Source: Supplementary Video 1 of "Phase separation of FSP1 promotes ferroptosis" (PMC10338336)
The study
Ferroptosis is a cell death driven by iron-dependent lipid peroxidation. FSP1 and GPX4 are two separate defences against it. The authors study icFSP1, a small molecule from a screen for inhibitors of human FSP1, and ask how it acts on FSP1 in cells.

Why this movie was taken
To follow the human FSP1 protein in living cells given the compound. The cells are Pfa1 mouse embryonic fibroblasts with normal (wild-type) Gpx4, stably overexpressing human FSP1 fused to EGFP and a Strep tag. Recording starts immediately after adding 2.5 µM icFSP1. There is one greyscale fluorescence panel; brightness reports the tagged FSP1. No membrane, nuclear or death marker is described for this movie. The printed clock runs from 00:00 to 08:15, with no units given; it is probably hours:minutes (about 100 distinct frames, so about 5 min apart), but this is inferred. Scale bar 10 µm.

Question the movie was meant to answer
Does the distribution of tagged human FSP1 within cells change after icFSP1 is added, and if so, how and when?

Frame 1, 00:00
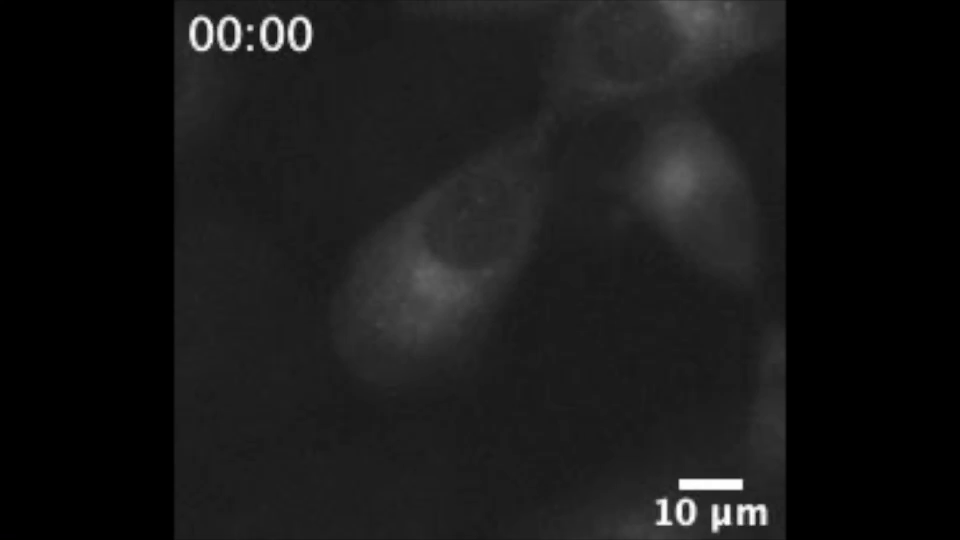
These fibroblasts are at baseline, with FSP1-EGFP spread through the cytoplasm and no widespread clustering. In the central cell the protein is smooth to finely mottled and richest in a patch beside the nucleus, probably over Golgi and ER membranes, though thicker cytoplasm there could add to the signal. The nucleus holds much less FSP1; the few tiny spots over it and in the cytoplasm, present at time zero, cannot yet be credited to the compound. The plasma membrane shows no sharp rim, but out-of-focus light could hide a thin membrane pool. Neighbouring cells share the perinuclear bias and differ in brightness, probably through expression level, thickness or focus.

From other work, FSP1 is an oxidoreductase that uses NAD(P)H to reduce ubiquinone and vitamin K. The reduced forms trap lipid radicals and stop peroxidation from spreading through membranes. N-terminal myristoylation helps hold FSP1 on membranes, so its location matters to its function. GPX4 works in parallel, using glutathione to detoxify lipid hydroperoxides, and because these cells retain it, they may well survive losing FSP1 activity. The experiment asks whether icFSP1 changes where FSP1 resides. The tag reports the protein's location, not its enzymatic activity or lipid peroxidation.

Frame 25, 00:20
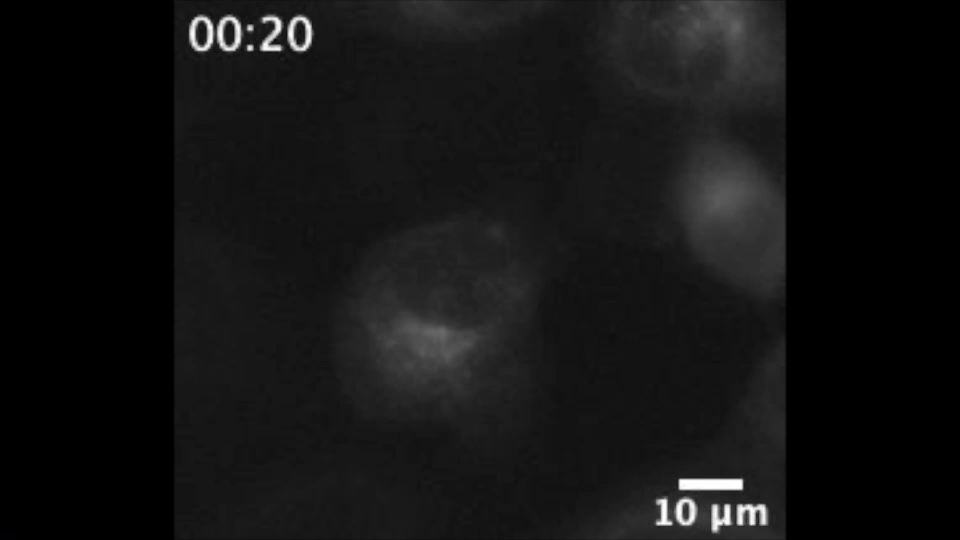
FSP1 has not condensed over these first 20 clock units (probably minutes). It stays membrane-like, still richest beside the nucleus and low within it. In the central fibroblast this pool now looks like a streaky crescent against the nucleus, which fits Golgi or ER membranes better than thick cytoplasm alone. A few specks among these membranes around 00:10 to 00:15 do not grow into a lasting set of spots. Focus shifts between time points, so the sharper texture cannot be read as FSP1 moving onto membranes.

What clearly changes is cell shape. By 00:10 the central cell has lost most of the narrow extension toward its upper neighbour, and it becomes rounder as its nucleus and perinuclear pool shift away together. The neighbours move the opposite way. This is probably ordinary fibroblast motility, with adhesions released and actomyosin pulling in the extension, though a response to handling or compound is possible. The nucleus still excludes FSP1, which argues against mitotic rounding, and no cell visibly bursts.

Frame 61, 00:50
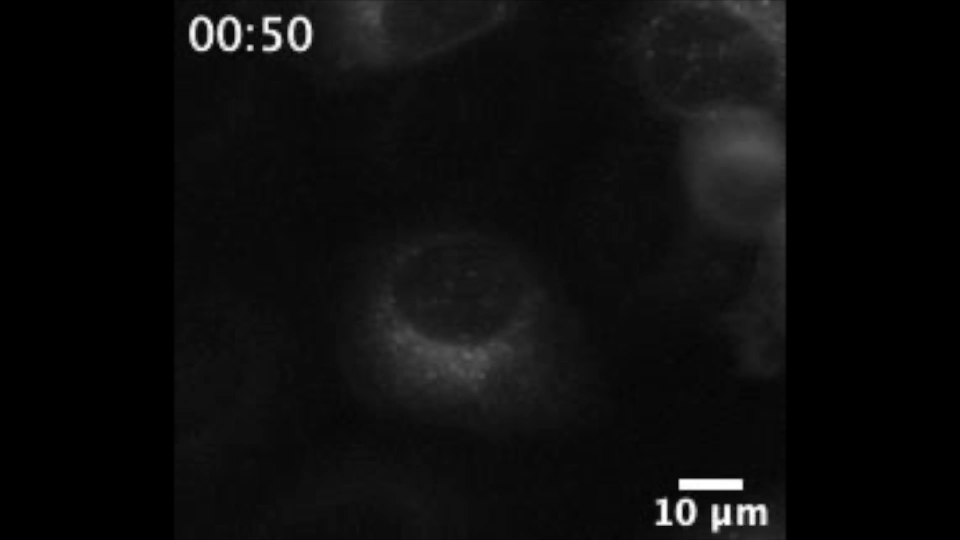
FSP1 may be starting to gather into small clusters, though most of it still lies in the perinuclear membrane pool. In the central fibroblast the streaky crescent turns grainy from about 00:40, and by 00:50 fine puncta stud it and the nuclear margin. A few more lie over the nucleus, probably in cytoplasm above or below it. The upper-right neighbour also gains specks from about 00:35, and they are still present at 00:50, unlike the fleeting ones noted earlier. Two cells changing together fits a shared response to icFSP1, such as FSP1 self-associating or collecting on vesicles. However, the nuclear edge also sharpens, so better focus could be revealing existing Golgi or ER structure. Growth of the puncta and loss of the smooth pool would favour real clustering.

The central cell's cytoplasm extends on the side away from its upper neighbours, consistent with respreading after its earlier retraction. The rounded right-hand neighbour moves up against the cell above, but is too blurred to judge for puncta. No cell visibly bursts.

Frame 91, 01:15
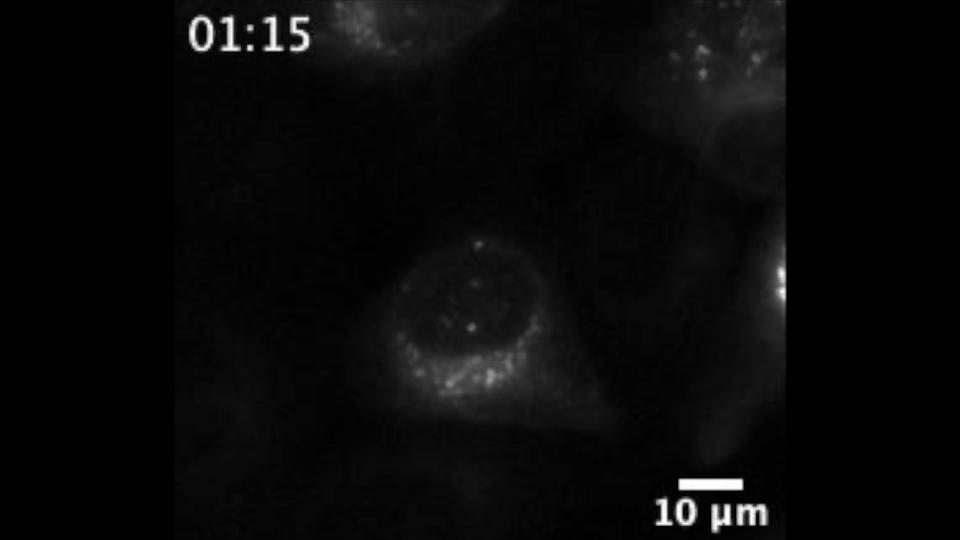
FSP1 is now gathering into real clusters, which strengthens the tentative reading at 00:50. In the central fibroblast, the grainy perinuclear crescent resolves into discrete puncta by about 01:00, and these brighten through 01:15. The bright perinuclear region shrinks by about 30% while its mean signal rises by almost half, so its total hardly changes, as expected if existing protein is being drawn together there. Allowing for the darkening background, the diffuse FSP1 farther out does not fall, so depletion of the wider pool is not yet shown. The upper-right neighbour's specks become fewer, larger spots, and the upper-left cell turns punctate by about 01:10. This spread across cells over some 25 clock units is hard to explain by focus alone and fits a shared response to icFSP1, though no untreated cells are shown for comparison.

FSP1 is probably self-associating at or near perinuclear membranes, where it is most abundant; collection on endosomes, lysosomes or lipid droplets remains possible, and fusion of individual puncta cannot be followed at this spacing. The response is uneven: very bright clusters appear in a cell at the right edge, while the formerly rounded neighbour flattens and dims without clear puncta. The central cell extends a pointed protrusion, so it is still motile and presumably alive.

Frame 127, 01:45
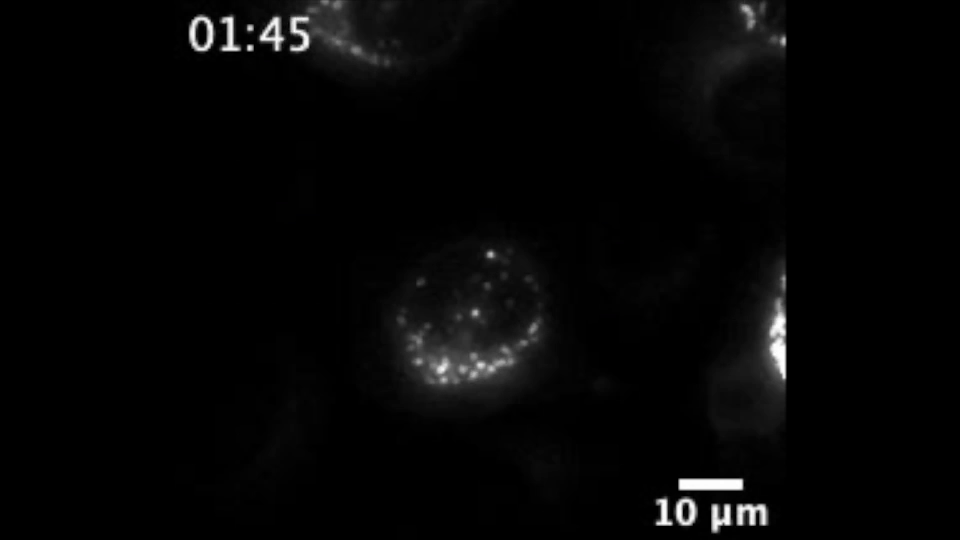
FSP1 is condensing further within its perinuclear pool. In the central fibroblast, the grainy crescent becomes a band of separate, brighter, mostly round puncta by 01:45. Spots at the nuclear margin and over the nucleus persist throughout as more appear around them, which argues for lasting assemblies rather than brief focus effects. The upper-left cell now has puncta strung along its nucleus, and the upper-right cell's clusters also brighten.

Probably FSP1 is leaving a dispersed membrane or cytosolic pool to self-associate, the larger clusters growing by recruitment or fusion, though neither is resolved. The surrounding haze looks lower, but the cell-free background falls to black by about 01:40 and the haze close to the cluster band holds steady above it, so this is not evidence that the dispersed pool is emptying. The puncta's roundness fits condensates but does not exclude vesicles or solid aggregates.

The central cell's pointed protrusion fades by 01:45. Its dim FSP1 is lost along with the background, so retraction cannot be told from fading. A faint rounded body appears beside the bright right-edge clusters only at 01:45; it could be a retracting cell or lobe, and is not evidence of death.

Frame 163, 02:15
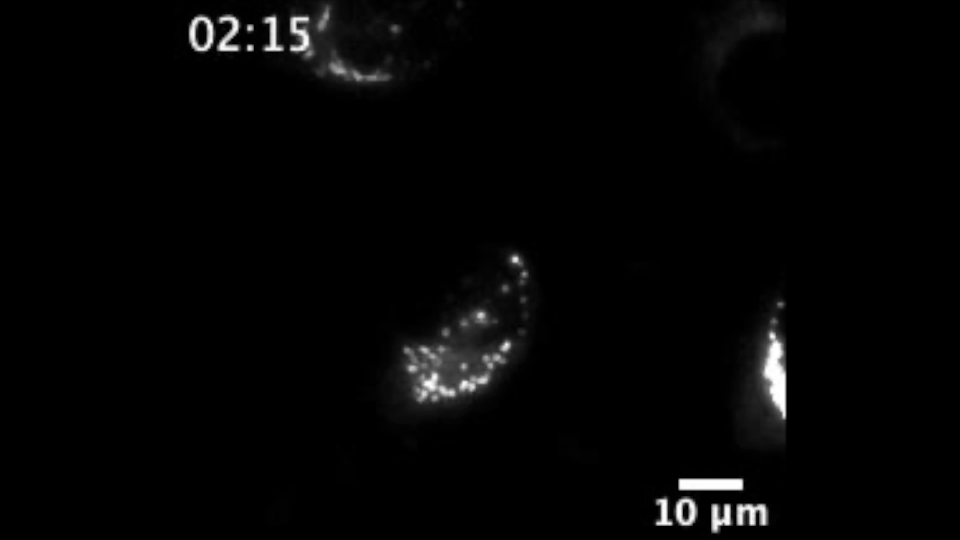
FSP1 stays in lasting clusters and continues to concentrate in them. In the central fibroblast the puncta brighten and stand apart, with a weak diffuse remnant among them; fainter FSP1 farther out may persist, because the background is already fully black. Many puncta keep their relative order from one time point to the next, including the bright spot at the upper tip, so they travel with the cytoplasm as stable bodies. In the upper-left cell, clusters along the nucleus crowd into short streaks. These could be packed puncta below resolution or elongated membrane-associated assemblies, so simple round droplets do not explain every structure.

The central cell's FSP1 pattern changes shape from about 02:00: the full ring around the nucleus gives way to a crescent as puncta on the upper-left side fade or shift inward. The clusters are probably gathering toward one side of the nucleus. Cell turning could contribute, but the cell edge and nuclear outline become too dim to show whether the cell contracts.

The upper-right cell with clusters has left the field by about 02:00. The dim cell now below its former place is the once-rounded neighbour, which spreads without clear puncta around its nucleus. It held roughly half the central cell's total FSP1 signal at the start, so a lower level may limit its clustering, although small puncta could also escape detection. The faint body at the right edge was gone by 01:50 and a similar one appears at 02:15, so a transient bleb or lobe now seems likelier than a retracting cell.

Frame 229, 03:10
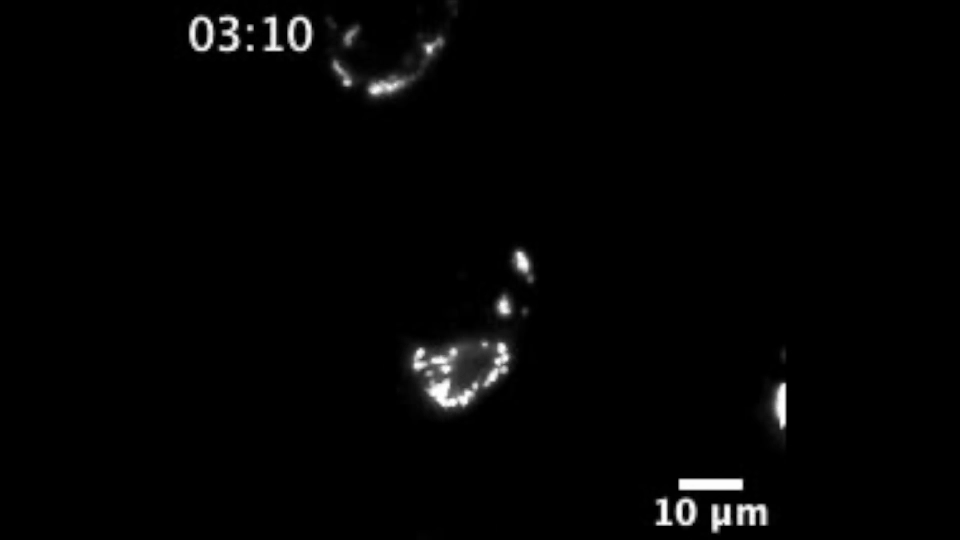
FSP1 clusters are now coarsening: smaller assemblies draw together into fewer, larger bodies. At the central fibroblast's upper tip, the leading spot and the small puncta trailing it close up by 02:30, form a lobed chain by 02:40 and look like one elongated body by 03:00. The bright spot formerly over the nucleus shifts toward that side and seems to take in its neighbours, leaving a second large body. Joining therefore contributes to growth, alongside possible recruitment from the diffuse pool.

The tip body has not rounded up by 03:10. This could mean a slowly relaxing, viscous condensate, or unfused puncta packed on membranes or vesicles; saturation hides internal boundaries. The main group condenses into a thick ring around weak residual haze, on the side of the nucleus where FSP1 was richest from the start. What draws it in is not visible, since the cell edge no longer shows. In companion recordings of cells given the same dose, clusters also collect around the nucleus while the cell stays spread, so whole-cell contraction is not required; transport along the cytoskeleton is a possible cause. The upper-left cell's clusters also consolidate into short, thick segments along its nucleus.

The dim, once-rounded neighbour fades from view by about 02:50 and the right-edge cell is mostly out of frame; neither shows death.

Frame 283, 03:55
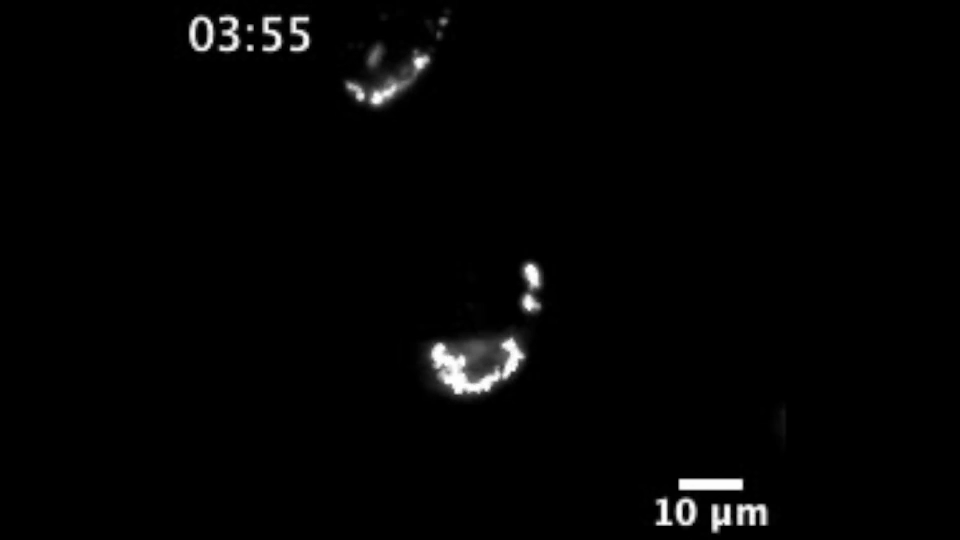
FSP1 clusters continue to join, and the central fibroblast now holds most of its visible tagged FSP1 in one lobed crescent and two separate bodies. Along the crescent, gaps between puncta close progressively, most clearly from about 03:40. By 03:55 few individual puncta remain distinct, although saturation may hide boundaries between touching ones. The two outlying bodies draw closer, from roughly 8 to 4.5 µm apart, and their small satellites are taken in or become indistinguishable from them. Cytoplasmic flow or cytoskeletal transport may bring the clusters together, with adhesion or fusion following contact; the movie reports only the FSP1, not the force.

The tip body is still elongated and the crescent has not rounded up. This weighs against freely flowing droplets and favours viscous or partly solid condensates, or clusters held on membranes. Weak haze persists inside the crescent, so some FSP1 may remain dispersed, though out-of-focus light could contribute.

The upper-left cell's segments also move closer together but stay distinct, so consolidation is uneven. The right-edge cell is nearly gone from view by 03:25, without visible death.

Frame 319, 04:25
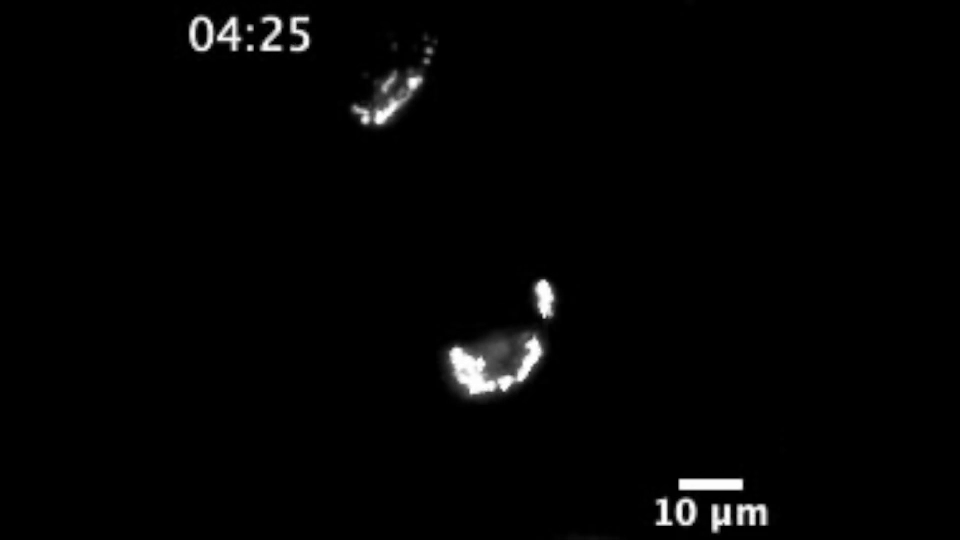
FSP1 clusters keep joining, but contact does not make them relax into round drops. In the central fibroblast, the two outlying bodies touch by 04:00 and form one body by 04:05. It is still about 6 µm long and half as wide at 04:25, with a faint waist at times. Small liquid droplets would usually round up well within some 20 clock units (probably minutes), so this favours very viscous or gel-like condensates, or clusters held together on membranes, although saturation could hide an internal boundary.

The crescent shows that contact is not always fusion: from about 04:05 its thin middle becomes beaded, and by 04:25 a small lump stands nearly separate between the two arms, while the left arm fills in. Cell movement or nuclear reshaping probably stretches weakly joined clusters. The haze inside persists, so FSP1 may not be fully depleted there.

The upper-left cell's segments crowd together, yet its inner rod and trailing small puncta stay distinct.

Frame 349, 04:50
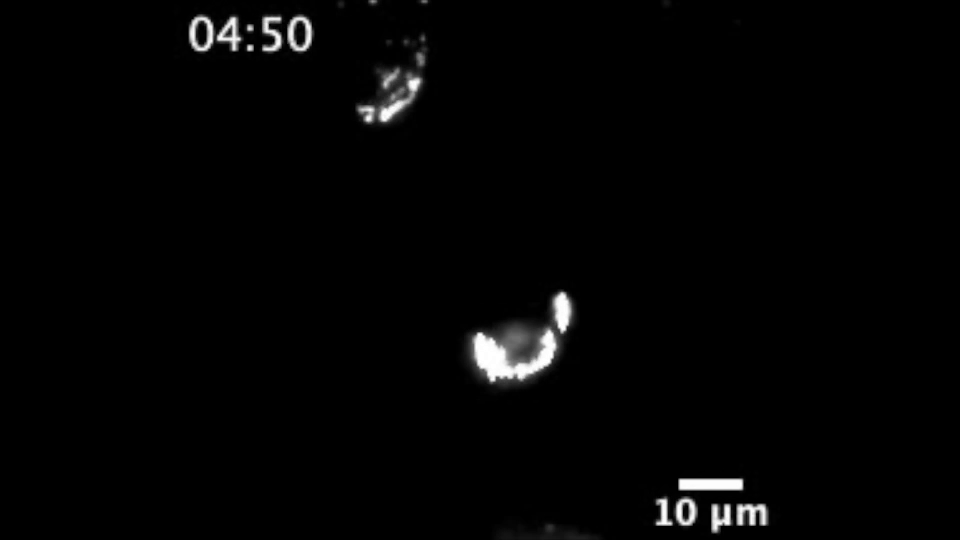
FSP1 clusters pack together again in the central fibroblast, reversing the near-separation seen at 04:25. The small lump joins the right arm by about 04:40, and from 04:45 the crescent is continuous, with only shallow notches left. The crescent is also narrower overall (about 15 to 13.5 µm), and its left arm has filled in. Some inward force within the cytoplasm probably presses the clusters together, with adhesion holding them, though its source is not visible and saturation could hide remaining boundaries.

The outlying body loses its waist and becomes a smoother spindle, so its parts may be merging slowly, yet it stays about 6 µm long. It also comes close to the right arm by 04:35, but a thin gap remains through 04:50, so proximity has not led to fusion. Haze persists inside the crescent.

The upper-left cell keeps separate rods and puncta. A dim cell entering at the lower edge shows mostly diffuse FSP1 with faint specks; low expression may limit clustering there, but defocus is possible.

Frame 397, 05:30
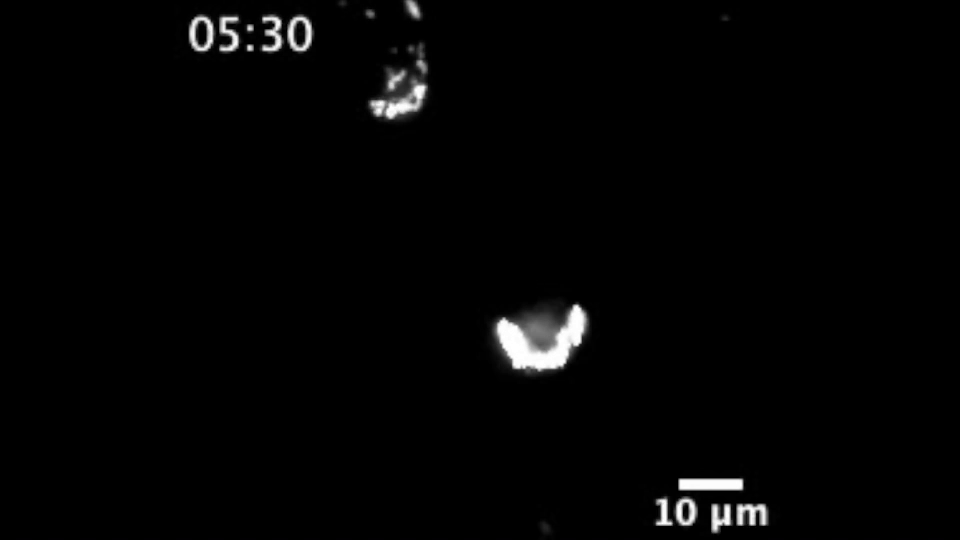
The central fibroblast gathers its last separate FSP1 body into the crescent, so almost all its bright FSP1 now forms one U-shaped assembly around the persistent haze. The spindle slides down beside the right arm rather than merging end to end: they touch at 05:05, but a thin dark line shows between them again at 05:10 to 05:15, and the contact is lasting only from 05:20. A notch still marks the junction at 05:30 and the spindle keeps its elongated outline, so this is adhesion with little, if any, mixing so far. The whole group shortens from about 14 to 10 µm along the spindle's line of travel but narrows only from about 15 to 14 µm across, so the spindle's descent accounts for most of the change. The crescent's middle splits faintly at 05:00 to 05:05 and then reseals and thickens, again fitting sticky, slowly relaxing clusters or membrane-held ones, with saturation hiding any internal seams.

The upper-left cell's outer segments crowd into a thicker, lumpy band, while its inner rod and trailing puncta stay separate. The dim lower cell largely leaves view, with no visible death.

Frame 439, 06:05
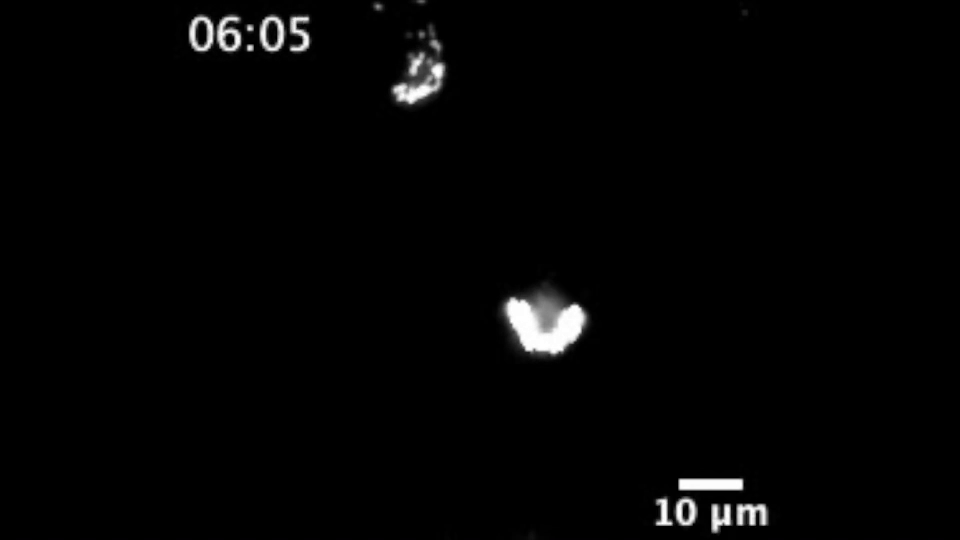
The central fibroblast's joined FSP1 bodies settle into one compact assembly, and the former spindle loses its separate outline. The notch at its junction largely disappears by 05:35, and from about 05:45 the right arm shortens and thickens until it matches the left. The earlier contact has therefore probably progressed to slow merging or tight packing, though saturation hides internal seams and tilting of the arm could also shorten it.

The whole assembly narrows modestly, from about 14 to 13 µm across, and its arms close in on the persistent haze. Its bright area holds near 58 µm², after doubling from about 26 µm² at 03:10 to nearly 60 µm² at 05:20, so FSP1 is now mainly being rearranged rather than added, unless saturation hides further gain. It still has not rounded up, which again favours viscous or gel-like material, or clusters held around the nucleus or on membranes, over freely flowing drops.

In the upper-left cell, the outer clusters crowd slightly while the inner rod and trailing puncta keep their arrangement. Neither cell visibly returns FSP1 to a dispersed pool, so the clustering lasts. Both cells shift in a similar direction, so stage drift may contribute to the apparent migration.

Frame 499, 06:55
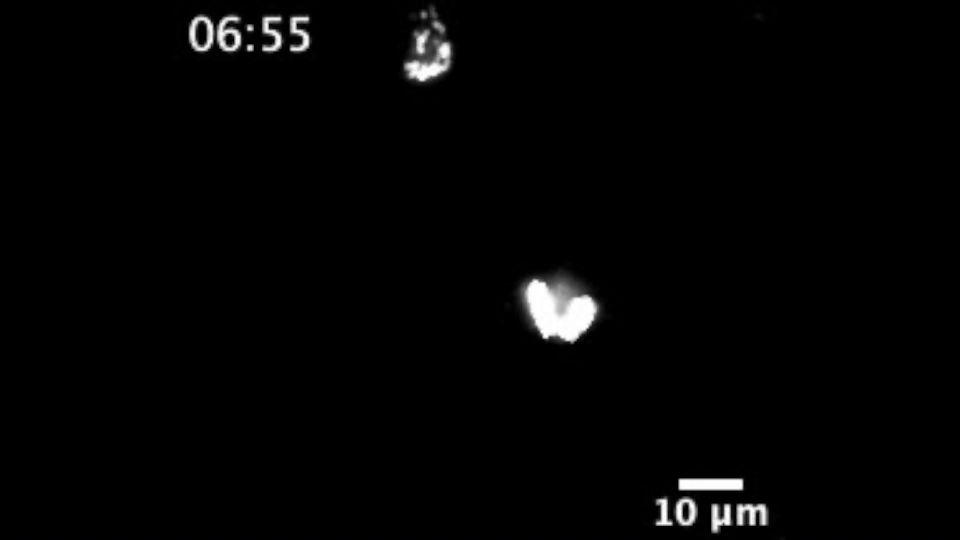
The central fibroblast keeps its FSP1 in one lasting assembly, which folds inward rather than rounding up. The assembly narrows from about 13 to 11 µm, and by 06:55 its U has tightened to a V or heart shape, with the right arm leaning toward the left. The left arm has been the longer one since about 06:20, so the lobes do not reshape together. A small notch at the base at 06:55 may mark a seam between joined clusters, but it appears only then. Cytoskeletal forces, nuclear reshaping or simple tilting could bend the assembly; neither the cell edge nor the nucleus is visible to decide. Its lack of relaxation still fits gel-like material or clusters held on membranes, and the haze between the arms persists.

The upper-left cell's outer band crowds slightly, while its inner rod and small puncta stay distinct. The central assembly moves about 2.5 µm sideways and back while this neighbour's clusters do not follow, so drift alone cannot explain its motion; the cell is probably still motile or moving its contents, and alive.

